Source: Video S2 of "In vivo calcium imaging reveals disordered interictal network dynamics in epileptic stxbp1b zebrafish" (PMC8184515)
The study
The authors image spontaneous brain activity in zebrafish larvae with a loss-of-function deletion in stxbp1b, a genetic epilepsy model, and in wild-type siblings, at 5 to 7 days post fertilization. They analyse recordings made between seizures; epochs with a seizure-like event in the field potential were excluded.

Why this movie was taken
It is a representative whole-brain recording from one genotype. The larva is paralysed and held in agarose, dorsal side up. Neurons express GCaMP6f under the neurod1 promoter (grey, brighter when calcium rises). Spinning disk confocal, 5x objective, a single plane whose field of view includes telencephalon, optic tectum, cerebellum and hindbrain; the analysis concerns the optic tectum. Single panel. Acquired at 20 frames per second and, per the legend, played at 10x speed; no clock or scale bar is visible in the supplied frames.

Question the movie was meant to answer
What spontaneous calcium activity occurs in the brain, particularly the optic tectum, and what are its extent and duration?

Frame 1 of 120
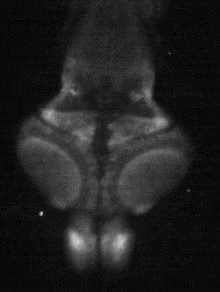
This is the brain of a paralysed zebrafish larva seen from above, its neurons reporting calcium through GCaMP6f. The paired telencephalic lobes lie at the front; behind them the two halves of the optic tectum flank the midline, followed by the cerebellum and the tapering hindbrain. Each tectal half has a smooth oval neuropil, where retinal axons meet tectal dendrites, bordered medially and caudally by the periventricular layer of cell bodies. Firing opens voltage-gated calcium channels, so GCaMP6f brightens when many neurons fire together and dims more slowly as calcium is cleared. In other work, tectal neurons form spontaneously active assemblies even without visual input.

Stxbp1 (Munc18-1) helps SNARE proteins assemble so that synaptic vesicles can fuse. Losing stxbp1b could therefore unbalance excitation and inhibition, and the recording asks how far tectal activity spreads between seizures and how long it lasts. Whether this larva is mutant or wild type is uncertain.

At this moment the tectum looks quiet: both neuropils are evenly dim, with no bright patch or wave. The telencephalon and lateral cerebellum are brighter on both sides, probably partly because neurod1 drives more indicator in their densely packed neurons; a single frame cannot separate expression from activity.

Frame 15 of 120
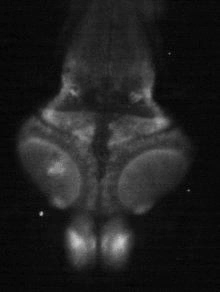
One group of neurons in one half of the tectum has fired together, the second local burst in this half. The first, around frame 7, lit a compact patch at the lateral edge of the neuropil that was nearly gone two frames later. The new patch lies more centrally: it is absent at frame 13, faint at frame 14 and clearly brighter than its surroundings at frame 15. A smaller spot near the rostral tip of the same neuropil brightens at the same time, so two separate sites are probably co-active. Most of that neuropil and the whole opposite tectal half stay dim, so the activity has not spread or crossed the midline.

Because neuropil holds processes rather than most cell bodies, the signal probably comes from calcium entering dendrites and axons of a local tectal assembly. Recurrent excitation could recruit such a group quickly while inhibition confines it; shared retinal input is another possibility. Neither can be separated here, and a focal event does not reveal genotype.

The lateral cerebellum and most of the telencephalon hardly change, which favours the suggestion that much of their brightness is baseline indicator signal. A medial stripe in one telencephalic lobe has glowed slightly since about frame 10, before the tectal patch appeared, so it probably reflects separate, slower activity.

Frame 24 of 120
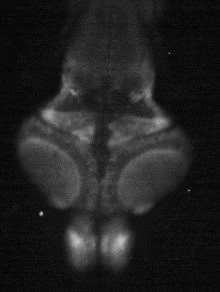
The tectal assembly has stopped firing together, and its calcium has been cleared. The patch in the neuropil falls to about a quarter of its rise within two frames of its peak and does not return by this frame. It fades in place: no bright front moves through the neuropil, and the opposite tectal half never joins in. The event was therefore brief and local. Pumps and exchangers remove calcium once firing ends, while inhibition or synaptic depression probably stopped the recurrent drive; the frames cannot say which. GCaMP6f usually takes hundreds of milliseconds to dim, so the underlying burst was probably shorter than the glow. Without a clock, I would not give it a duration in seconds.

The small rostral spot in the same neuropil fades together with the main patch, which supports a second, weaker co-active site. A steadier glow remains at the rostral tips of both neuropils and is probably baseline indicator signal.

The medial telencephalic stripe also sinks back over this interval, more gradually than the tectal patch. The cerebellum stays steady, so the burst's end brought no visible wider response.

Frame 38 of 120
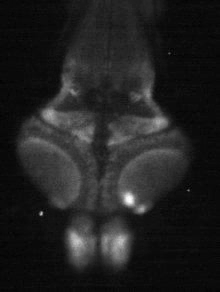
After a quiet interval, a small group of neuronal processes fires together in the rostromedial neuropil of one tectal half, opposite the earlier bursts. GCaMP6f is still at baseline there at frame 37, then flares to saturation at frame 38, so the group was recruited faster than the movie resolves. The rostral tip of the same neuropil also brightens, separated from the main focus by a dimmer gap, while its counterpart across the midline does not.

The tips carry a steady baseline glow, but this one has now clearly become active on top of it. Its processes may share an input with the main focus, such as retinal axons, or be coupled to it through local excitation. The order of recruitment is unresolved.

The adjacent periventricular cell bodies show no clear rise, so the signal probably comes mainly from dendrites or axons. The rest of this neuropil and the opposite tectum remain near baseline, so within the tectum the burst is focal. The cerebellum brightens slightly on both sides in the same frame, by only a few per cent in its lateral parts, which hints at a weak wider involvement. Parts of the telencephalon had already been brightening slowly over the preceding frames, so that change does not follow the burst. Its duration is not yet known.

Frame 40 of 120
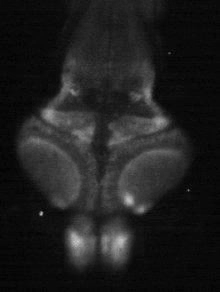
The tectal burst is already ending: calcium in the rostromedial neuropil is falling, so the processes there have probably stopped firing together or slowed sharply. GCaMP6f stays near its peak through frame 39, then drops to a little over half of its rise by frame 40. The short plateau could mean that firing continued, or only that the brightest pixels were saturated.

The signal shrinks in place, with no front moving into the rest of the neuropil and no recruitment across the midline. The rostral tip loses about the same share of its own, smaller rise over the same frames. The two sites therefore flare and fade together, as expected if one assembly or one shared input spans both.

Like the burst at frame 15, this one rises abruptly, stays local within the tectum and begins fading within a few frames. That fits a brief assembly burst held in check by inhibition or synaptic depression, although a short-lived shared input would look the same.

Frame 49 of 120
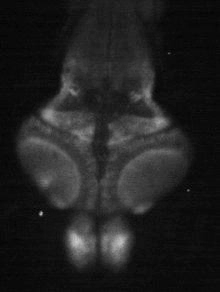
The second half's rostromedial burst is over, and a different group of processes has now fired in the opposite tectal half. In the rostromedial neuropil, calcium keeps falling in place: GCaMP6f is faint by frame 43 and near baseline by frame 45, so clearance takes longer than the abrupt rise. The rostral tip settles to a steady residual glow, which fits a small response on top of a high baseline.

Around frames 43 to 44 a very faint patch appears farther lateral in that same neuropil, perhaps a few weakly active processes. Both neuropils are then quiet through frame 48. At frame 49 a compact, dimmer patch appears abruptly at the lateral edge of the opposite neuropil. The lull, and a position that does not mirror the rostromedial focus, argue against a wave crossing the midline; separate local assemblies, or separate inputs to them, are more likely. A delayed, indirect link cannot be excluded from one sequence.

The telencephalon shows no matching flare, so activity remains focal. Whether this new burst will grow or fade is not yet known.

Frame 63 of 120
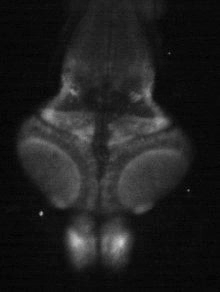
The two tectal halves fired one after the other: as the lateral patch began to fade, a patch of similar strength appeared at the lateral edge of the opposite neuropil. The first is weaker at frame 50 and almost gone by frame 51. The second is absent at frame 49, peaks at frame 50 and sinks away by about frame 53. Neither spreads into the surrounding neuropil.

The one-frame delay and the roughly corresponding lateral positions suggest a link between the halves or a shared drive, though two independent bursts could also coincide. In zebrafish larvae each eye projects only to the opposite tectum, and the intertectal neurons identified so far are inhibitory (PMC6884480), so a direct excitatory crossing is not the obvious explanation.

A weaker patch then flickers in the lateral neuropil of that second half at frame 60 and is gone by frame 61. It lies slightly medial to the frame-50 site, where the very faint signal was seen near frame 44, so the same small group may have been active again.

Between these bursts, and again by frame 63, both neuropils sit near baseline. Such lulls suggest that assemblies fire intermittently, with inhibition or weak drive keeping them silent between bursts. The rostral tips, telencephalon and cerebellum hold their steady glow.

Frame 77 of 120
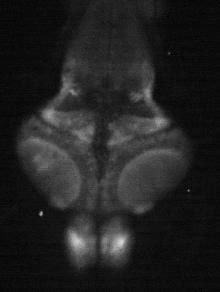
The tectum has left its lull, and its two halves have fired in close succession. At frame 73 a compact group at the lateral side of one neuropil fires abruptly: GCaMP6f is at baseline there at frame 72, bright one frame later, then fades over frames 74 to 76. As it fades, a new group fires in the caudolateral neuropil of the other half, faint at frame 75, clearer at frame 76 and a broad, uneven patch by frame 77.

This second onset is more gradual than the earlier flares and extends caudally as it grows, perhaps because members of the assembly were recruited in steps or because firing, and so calcium, built up. Recurrent excitation could do this, as could a growing input from the retina or elsewhere. The patch overlaps the site that fired near frame 7, so some of the same processes may be involved.

As at frames 49 and 50, activity in one half is followed by activity in the other, this time after about two frames and in the reverse direction. A link or shared drive becomes somewhat more plausible, but independent assemblies could coincide.

The periventricular cell layer, telencephalon and cerebellum show no clear matching rise, so activity remains confined to part of the neuropil. Whether the caudolateral burst has peaked is unknown.

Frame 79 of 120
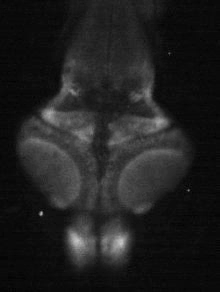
The caudolateral assembly has stopped firing together, and calcium in its processes has returned close to resting level. The GCaMP6f patch, clear at frame 77, is only a faint trace at frame 78 and is indistinguishable from the surrounding neuropil by frame 79. It disappears in place, with no front crossing the neuropil and no answering flare in the opposite tectal half.

The burst built up over at least two frames but fell mostly within one, the reverse of the rostromedial burst, which rose abruptly and cleared slowly. The fast fall suggests firing ended sharply and left a modest calcium load for pumps and exchangers to remove. Inhibition or synaptic depression could have stopped it, as could the loss of a shared input.

The periventricular cells, cerebellum and telencephalon show no clear change as the burst ends, so this event too remained local and brief, without recruiting the wider brain.

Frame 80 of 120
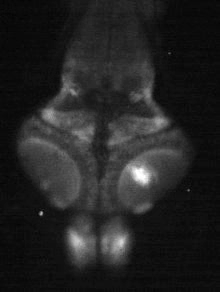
A large group of neuronal processes in the caudomedial-to-central neuropil of one tectal half has just fired nearly together. GCaMP6f is at baseline there at frame 79 and intensely bright one frame later, so recruitment was faster than the movie can resolve, unlike the stepwise build-up of the caudolateral burst. Strong recurrent excitation or a synchronous input, for example from the retina, could both do this. A dimmer fringe surrounds the core, perhaps weakly recruited processes or simply scattered light, and the core looks saturated, so its true calcium peak is hidden.

A small, faint patch also appears at the lateral edge of the opposite neuropil. It does not mirror the main focus, but it overlaps the site that fired at frame 49, so some of the same processes may be active again. With the paired bursts at frames 49 to 50 and 73 to 77, it adds some support for shared drive or an indirect link; coincidence remains possible.

The periventricular cells, telencephalon and cerebellum show no comparable rise. The hindbrain brightens faintly, most visibly in a column on the same side as the burst, so neurons outside the tectum may already be joining. Most of the neuropil is still near baseline in this frame.

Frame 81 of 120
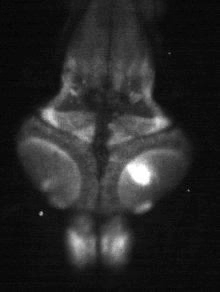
The tectal burst has become part of a brain-wide event: within one frame, neurons in the hindbrain, cerebellum, telencephalon and both tectal halves all gain calcium. The saturated GCaMP6f core expands on all sides, most toward the caudomedial edge of the neuropil, though saturation and scattered light exaggerate its size. A spot in the adjacent periventricular layer brightens sharply, the first clear sign of active cell bodies, and the lateral patch in the opposite neuropil strengthens. The caudal margin of the neuropil lights up on both sides, and so does the rostral tip beside the main focus.

Outside the tectum, paired hindbrain columns rise by about 60 to 70 per cent and the cerebellum by about 30 per cent on both sides. The telencephalic lobes rise less, by about 13 per cent, with more in a medial strip of one lobe. Light scattered from the tectum would not produce such distant, paired structure.

In other work, some spontaneous tectal assemblies fire in association with tail movements (PMC6021757), so this could be a motor command without movement in the paralysed larva. The hindbrain was already faintly brighter at frame 80, so the frames do not establish that the tectum drove it; a shared or ascending drive is also possible.

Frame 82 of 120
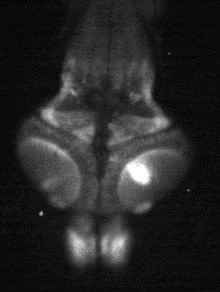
The tectal burst has stopped expanding, but its balance is shifting: processes along the deep caudomedial margin of the neuropil are still gaining calcium while those at the rostral and lateral edges begin to lose it. The saturated GCaMP6f core pulls in slightly on those sides as a bright rim strengthens toward the periventricular layer. The caudal margin of the opposite neuropil also keeps brightening, so this deep zone is being recruited on both sides. In other work, periventricular neurons send their dendrites and axons through it, so late firing there could reflect local tectal neurons recruited after the first volley. The small periventricular spot brightens further, which supports some active cell bodies. Saturation still hides whether the core itself is firing or clearing.

Elsewhere the regions part company. The hindbrain columns and cerebellum fall to about two thirds of their rise, as expected if they fired one short volley and are now clearing calcium. The telencephalon is still rising, to about 20 per cent in both lobes and nearly 50 per cent in a medial strip of one lobe. The forebrain therefore peaks after the hindbrain, because it is recruited later or fires for longer. The opposite tectum's lateral patch weakens slightly.

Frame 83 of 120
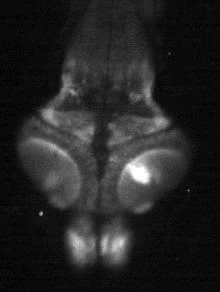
The large tectal assembly is now winding down: calcium falls around the whole rim of the focus, including the deep margin that was still gaining a frame earlier, while the centre stays saturated. The late firing along that margin was therefore brief. Firing has probably stopped or slowed at the edges, letting pumps and exchangers gain on calcium entry. The core may still be firing, or may simply have more calcium to clear.

New activity appears at two edges of this decline. Just lateral to the core, a small patch brightens where a separate burst occurred at frame 73, so that group may have fired again. In the opposite neuropil, the lateral patch fades as a diffuse glow appears nearer the centre. Neighbouring processes may have fired as the first ones cleared; one frame cannot establish a travelling wave.

The periventricular spot persists. Hindbrain and cerebellar calcium keeps falling, but the telencephalon stays up, with its medial strip still brightening, so the wider response is shifting toward the forebrain rather than simply ending. In drug-induced zebrafish seizures, activity spreads from anterior to posterior (PMC6424556); here the telencephalon peaks later than the hindbrain, which does not match that pattern.

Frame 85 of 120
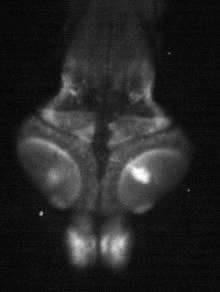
The large assembly keeps shutting down from its edges, while processes in the opposite tectum have now fired more strongly. Around the focus, including the corner nearest the periventricular layer, GCaMP6f keeps falling. The core stays bright, but its saturated area shrinks each frame and its edges soften, so calcium clearance is probably overtaking entry there too. This decay takes several frames, against a rise of one or two, as expected if a large calcium load is removed after firing slows.

In the opposite neuropil, the diffuse glow becomes a compact, brighter patch that peaks at frame 84 and is only slightly weaker at frame 85, which makes it a real, delayed response. It has moved inward from the lateral edge to a position roughly matching the central part of the main focus. An indirect pathway or shared drive becomes more plausible, though not proven. Each eye projects only to the opposite tectum, and the intertectal neurons identified so far are inhibitory (PMC6884480), so neither one eye nor a direct excitatory commissure readily explains it.

The telencephalon stays about 20 per cent above its resting level, and more in its medial strip, so forebrain neurons are either still firing or clearing calcium slowly. The hindbrain and cerebellum keep fading.

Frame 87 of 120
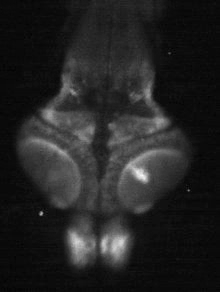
Both tectal halves are now clearing calcium, and the central patch in the opposite half finishes first. It dims by frame 86 and is barely above baseline by frame 87, so the delayed response was brief and did not re-excite the main focus. Its processes probably fired more weakly, leaving little calcium to remove.

In the large assembly, GCaMP6f fades along the flanks and at the caudomedial corner. The core is no longer uniformly saturated, so an uneven texture emerges and its decline can at last be followed: firing has probably stopped or slowed there too. What remains is an elongated strip running from the periventricular margin into the neuropil. In other work, periventricular neurons send processes radially along such a path, so the strip may mark the most heavily active ones, though retinal axons could contribute. The small periventricular spot is also fading, as expected if a few cell bodies joined this burst.

The caudal margins of both neuropils remain clearly brighter than before the burst, so calcium lingers on both sides of the midline. The telencephalon also stays elevated, most in its medial strip, whereas the hindbrain and cerebellum are most of the way back to rest.

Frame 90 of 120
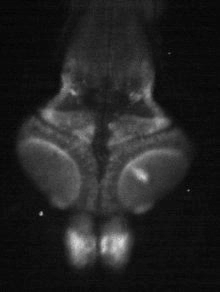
The large tectal assembly is still clearing calcium, with no sign of re-firing. From frame 87 to frame 90, GCaMP6f falls steadily in place and the strip narrows. Its end next to the periventricular margin thins to a faint tail, while the part farthest from the cell bodies, toward the more superficial neuropil, stays brightest. Processes there probably took up the most calcium, or a few may still be firing weakly.

The caudolateral burst lost most of its signal within one frame, so the indicator's own off-rate cannot by itself explain this long tail. A heavier calcium load, which takes pumps and exchangers longer to remove, or firing that tapers off rather than stopping, would fit better; the fluorescence cannot separate them.

The opposite tectum's central patch is back near baseline by frame 88, well before the main focus, but its caudal margin is still bright and fades slowly. The telencephalon has not begun to settle: its medial strip is at its brightest now, about 70 per cent above rest, nine frames after the hindbrain peaked. Such a long plateau suggests continued forebrain firing, which can outlast the volley in the tectum and hindbrain. The hindbrain and cerebellum are close to rest.

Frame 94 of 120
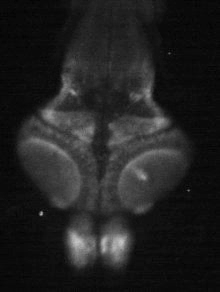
The assembly's remaining calcium is draining away without any renewed firing strong enough to show. GCaMP6f falls smoothly from frame 90 to frame 94: the strip dims in place, its link to the periventricular margin grows faint but persists, and a small spot at its far end outlasts the rest. The absence of any rebound favours passive clearance of a heavy calcium load over repeated bursts, although weak, tapering firing could look the same.

The bright end lies farthest from the cell bodies. In other work, retinal axons meet the outer dendrites of tectal neurons in the superficial and middle layers (PMC2647910), so the last calcium could be in either partner.

Fourteen frames after onset, this focus is still well above baseline, making it the longest tectal event so far. The caudal margin of the opposite neuropil is also still slightly bright, though no new patch fires there. The telencephalon has begun to fall: its lobes are about 13 per cent above rest and the medial strip about 50 per cent, so the forebrain part of this event is ending on a similarly slow course. The hindbrain and cerebellum are at rest.

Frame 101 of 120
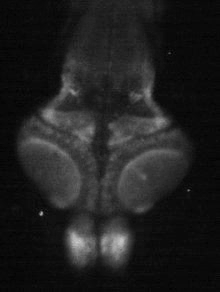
The large tectal assembly has almost finished clearing its calcium, and no new group has fired. GCaMP6f in the strip declines gradually from frame 94 to frame 101 without a rebound, leaving a small faint spot 21 frames after onset. With each step down smaller than the early losses, this looks like pumps and exchangers removing the last of a heavy load, although sparse residual firing remains possible.

A thin, dim track still joins that spot to the periventricular margin. Its persistence along a radial line supports the idea that processes of periventricular neurons carry part of the signal, without excluding retinal axons.

Both tectal halves are otherwise quiet. Synaptic depression or lingering inhibition after the big burst could contribute, but similar lulls occurred before it. The telencephalon is settling too: the medial strip of one lobe has lost about half of its remaining rise since frame 94 and both lobes have dimmed, a calcium decline that follows the plateau of the brain-wide event. The cerebellum and hindbrain stay at rest.

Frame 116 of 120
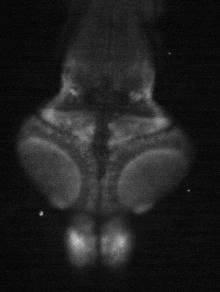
A separate group of processes has fired and fallen silent at the lateral edge of the tectal half opposite the large burst, whose own calcium has now fully cleared. GCaMP6f is at baseline at this edge at frame 101, bright in a compact patch at frames 102 and 103, only a trace by frame 106 and absent by frame 109. It fades in place, so this assembly probably fired one short, synchronous volley driven by local recurrence or a focal input.

The patch overlaps the site that fired near frame 7, and partly the caudolateral burst of frame 77, so some of the same processes may be reused. It lies caudal to the lateral site that joined the large burst at frame 80. Its firing argues against tectum-wide suppression after the big burst, though local depression remains possible.

At frame 109 a weak patch flickers at the lateral edge of the other neuropil, beside the frame-50 site, and is gone by about frame 111. It follows by seven frames, too late to suggest a direct answer.

The old strip fades into baseline by about frame 106, some 26 frames after onset, and the telencephalon's slow decline reaches its resting level at about frame 110. Both neuropils are quiet at frame 116, and the cerebellum and hindbrain show no matching flare.

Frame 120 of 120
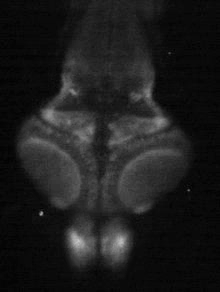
The tectum ends the recording at rest: no assembly fires between frames 116 and 120, and GCaMP6f in both neuropils stays at baseline. The rostral tips and telencephalic lobes are back at their resting glow, which is probably mostly baseline indicator signal. The caudomedial focus of the large burst remains silent long after its calcium cleared, so that burst did not start a sustained or repeating discharge.

Across the movie, spontaneous tectal activity takes the form of intermittent bursts at changing and sometimes reused sites, separated by lulls. Most stay within a small part of one neuropil and fade within a few frames. The frame-80 burst is the exception. It came with a brief hindbrain and cerebellar response, a delayed response in the opposite tectum and a long telencephalic plateau, and its own decay took about 26 frames, which measures calcium clearance as well as firing. Local recurrence limited by inhibition or depression could produce the focal bursts, as could patchy shared input; the large one needs coordination across the brain. One larva of uncertain genotype cannot show what stxbp1b loss changes.

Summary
Tectal neurons fire in groups. Calcium enters their processes, brightening GCaMP6f, and is then cleared by pumps and exchangers. Brief, focal bursts appeared in changing parts of the neuropil near frames 7, 15, 38, 49, 50, 60, 73, 77, 102 and 109, separated by lulls. Most faded in place within a few frames, as expected if inhibition or synaptic depression limits local excitation; brief shared input could look the same. Bursts at 49 and 50, and at 73 and 75–77, fell in opposite halves in close succession.

The exception began at frame 80, when a caudomedial-to-central assembly fired almost at once and saturated the signal. One frame later the event was brain-wide: paired hindbrain columns rose by about 60–70 per cent, the cerebellum by about 30 per cent, and the telencephalon and the caudal margins of both neuropils also brightened. The hindbrain and cerebellum faded over several frames. A patch in the opposite tectum peaked at 84 and was almost gone at 87. The telencephalon stayed elevated, its medial strip peaking near frame 90, and settled by about 110. The main focus shrank to a radial strip and reached baseline near frame 106. By frame 120 the brain was at rest.

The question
The movie answers partly. Spontaneous tectal activity consists of intermittent local bursts, mostly strongly brightening about a tenth of one neuropil and lasting a few frames. The largest strongly brightened nearly half of one neuropil at frame 81, although scattered light inflates that figure. It lasted about 26 frames and came with activity in the opposite tectum, hindbrain, cerebellum and telencephalon.

These durations include calcium clearance, and saturation hides the peak. Without a clock, and with the movie's frame sampling unknown, I cannot convert them reliably to seconds. One plane in one larva, probably but not certainly the mutant, cannot show any effect of stxbp1b loss. The study's companion whole-brain recording, probably the wild-type sibling, also shows focal tectal bursts, and one brief, weaker event in the hindbrain and cerebellum without a large tectal burst.

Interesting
1. The large tectal burst is one part of a brain-wide event. Some spontaneous tectal assemblies accompany tail movements (PMC6021757), so it could include a motor command. Drug-induced seizures in larvae spread from anterior to posterior (PMC6424556); here the telencephalon peaks after the hindbrain. I am confident of the wide recruitment but not of its order, because the hindbrain was already faintly brighter at frame 80. Faster volumetric imaging with fictive motor nerve and field recordings, and tectal silencing, would test order and cause.

2. Sites recur. One lateral site fires at frame 49 and again at 80–81; another fires near 7, 77 and 102. Bursts in the two halves sometimes follow each other within one or two frames. Confidence is moderate for location, low for shared cells or a link. Each eye projects only to the opposite tectum and the known intertectal neurons are inhibitory (PMC6884480), so a common drive deserves testing. Cell-resolved imaging, then removal of the eyes or cutting the intertectal commissure, would separate these.

3. The decaying burst leaves a radial strip (frame 87), perhaps processes of periventricular neurons with the largest calcium load. Confidence is low to moderate. Sparse labelling, or separate indicators in retinal axons and tectal neurons, would identify them.

